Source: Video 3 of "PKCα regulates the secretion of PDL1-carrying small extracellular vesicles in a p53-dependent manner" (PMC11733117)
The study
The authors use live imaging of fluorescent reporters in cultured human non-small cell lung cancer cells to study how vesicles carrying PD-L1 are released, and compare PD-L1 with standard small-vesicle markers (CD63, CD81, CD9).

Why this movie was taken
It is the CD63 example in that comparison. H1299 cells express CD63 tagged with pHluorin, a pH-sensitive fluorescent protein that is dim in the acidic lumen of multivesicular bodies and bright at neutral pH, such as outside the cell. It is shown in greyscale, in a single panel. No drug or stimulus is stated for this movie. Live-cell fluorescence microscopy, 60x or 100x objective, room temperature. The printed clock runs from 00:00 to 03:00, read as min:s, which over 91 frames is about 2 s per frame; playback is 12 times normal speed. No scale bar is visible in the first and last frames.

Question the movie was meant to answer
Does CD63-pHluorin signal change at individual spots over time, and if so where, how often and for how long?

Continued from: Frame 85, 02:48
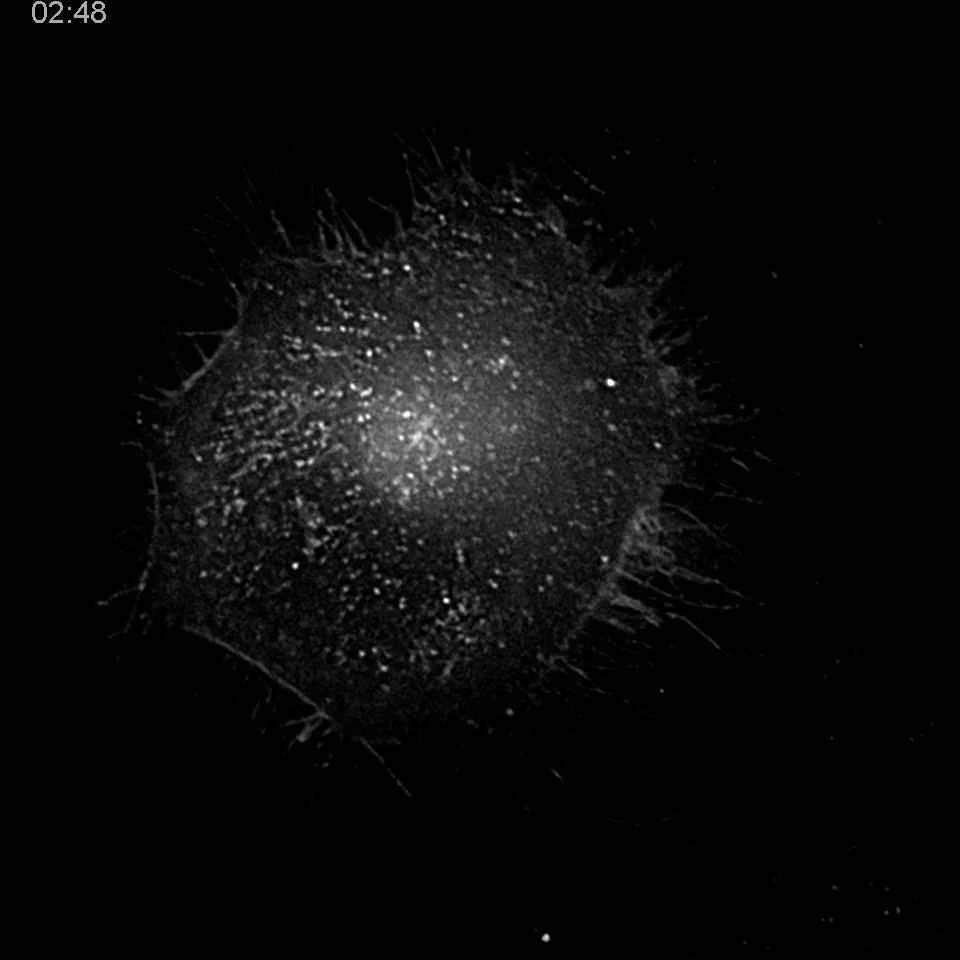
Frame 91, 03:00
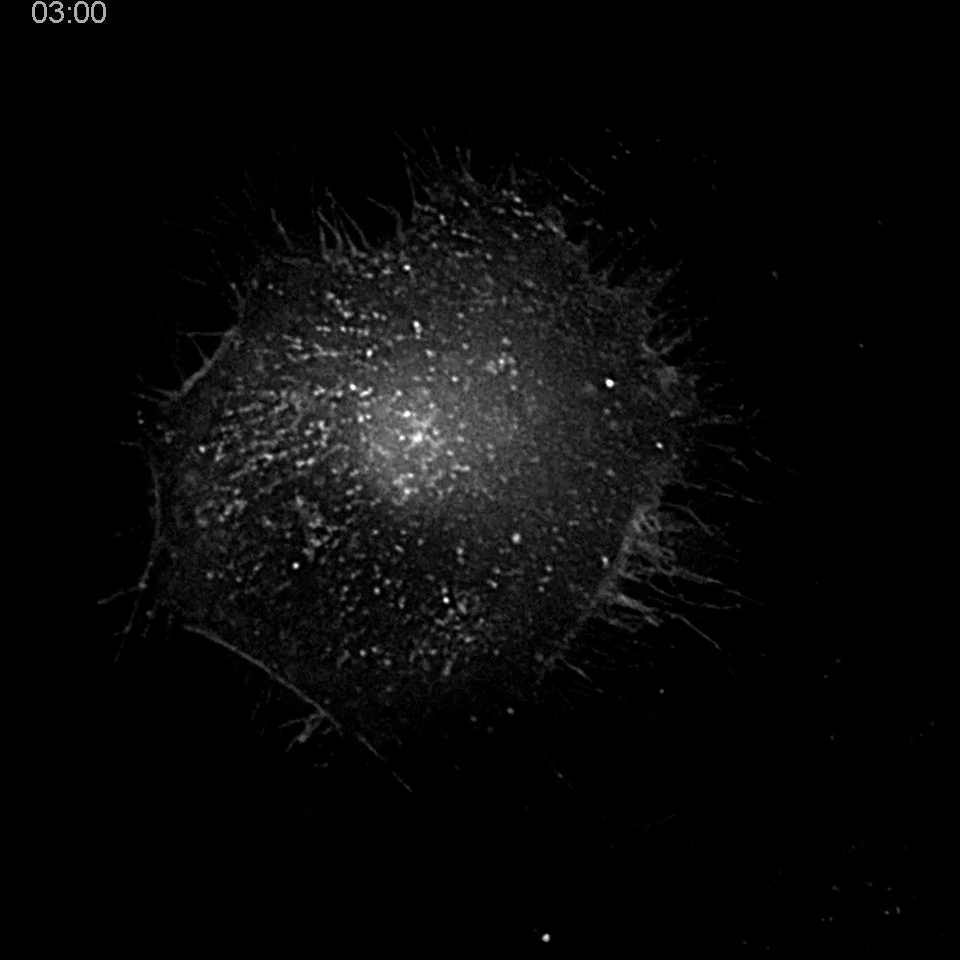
One compartment brightens strongly just before the recording ends, below and to the right of the cell centre, but it may not be a new fusion. A dim CD63 spot has been jittering there since before 02:48; it strengthens from about 02:50, steps up at 02:56 and holds that level to 03:00, with neighbours equally sharp. A multivesicular body fusing at last is possible, but brightening in stages from a visible, mobile spot also fits a neutral compartment rising into focus or growing by merging. The recording stops before any decay could decide.

Near the left margin a punctum that shifts about at 02:48 settles by 02:52 and stays bright, so it is probably a mobile compartment that has docked or paused. The punctum inside the lower-right margin is still present, as it has been for most of the movie. The branched central endosomes gain a brighter node, probably from regrouping membranes.

Over three minutes, the best fusion candidates were sparse and at separate sites, each rising within 2 s and fading in place with half-lives of about 4 to 17 s, while most left-side puncta stayed anchored. CD63 signal alone cannot prove that each released vesicles.

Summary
H1299 cells carry CD63 in multivesicular bodies, whose acidic lumen quenches pHluorin. Fusion with the plasma membrane neutralises the lumen, so CD63 should flash in place, then fade as it spreads, leaves on vesicles or is re-acidified.

With no stimulus stated, this cell showed seven CD63 spots that did this: each rose within one 2 s frame, stayed put and faded. They began at 00:24, 01:24, 01:36, 01:40, 01:50, 02:00 and 02:04, at separate sites. Other bright spots were mobile or already present: the lower-margin spot (00:42–00:58), the inner right-margin spot (from 00:38), the upper-left traveller (from 01:26), the lower-left-edge spot (01:34) and the lower-right punctum of 02:40. They are probably neutral carriers or stable compartments.

Most puncta in the left-side rows stayed anchored, while central endosomes regrouped. The right margin drew inward by about 5% of the cell's width. Left-side blurring until 02:22, and part of the apparent loss of filopodia at the lower edge, came from slow focal drift. Focus then flipped between two planes until 02:30. General dimming (mean signal down by nearly half) probably includes bleaching.

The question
Yes for signal change, partly for secretion. CD63-pHluorin changes at individual spots: seven clear candidates in three minutes, about two per minute. Five began between 01:36 and 02:04, but at distinct sites and in too small a number to call a burst. They lay mostly in the cell interior, from the perinuclear region to the lower half, with one just inside the lower-right margin. Their half-lives were about 17, 7, 10, 5, 8, 4 and 9 s, in order.

In HeLa cells, CD63-pHluorin fusion signals lasted about 107 s on average, against about 1–2 s for secretory-vesicle reporters [PMC5839777]. These fade faster than that average, although half-life and total duration are not the same measure. The count is a minimum in crowded or blurred regions, and fusion of an acidic body with a neutral vesicle could look the same. The 02:56 brightening is unresolved, because a dim mobile spot preceded it and the recording ends. The movie does not prove vesicle release, and one cell without PD-L1 cannot settle the comparison.

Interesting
1. The left side holds CD63 puncta in rows that barely move for three minutes; about three quarters are still in place after focus returns. They may be surface clusters or vesicles held along adhesions or actin bundles. The anchoring is clear; the cause is a guess. Co-imaging paxillin, actin and clathrin in TIRF, with brief acid washes to identify surface-exposed CD63, would test it.

2. Two kinds of bright CD63 spot coexist: fixed ones that flash and fade, and mobile ones that keep their brightness. The lower-margin spot crossed about an eighth of the cell's width in 16 s. The mobile ones suggest CD63 in neutral carriers, perhaps early or recycling endosomes; this is moderately secure. Counting flashes without tracking would mistake them for fusions. Co-imaging a pH-insensitive tag on CD63, with Rab5, Rab7 and Rab11, would separate them.

3. The right margin withdraws, and the long-lived puncta inside it move inward with it, more near the edge than farther in, while the bright speck below the cell stays fixed. This favours cell-attached vesicle clusters or neutral compartments over deposits on the substrate. Retraction could leave membrane or migrasome-like remnants, but many outside specks were present at the start, so a link is speculative. Light or room-temperature stress could also cause it. Longer imaging at 37 °C and lower light, with a migrasome marker such as TSPAN4, would help.

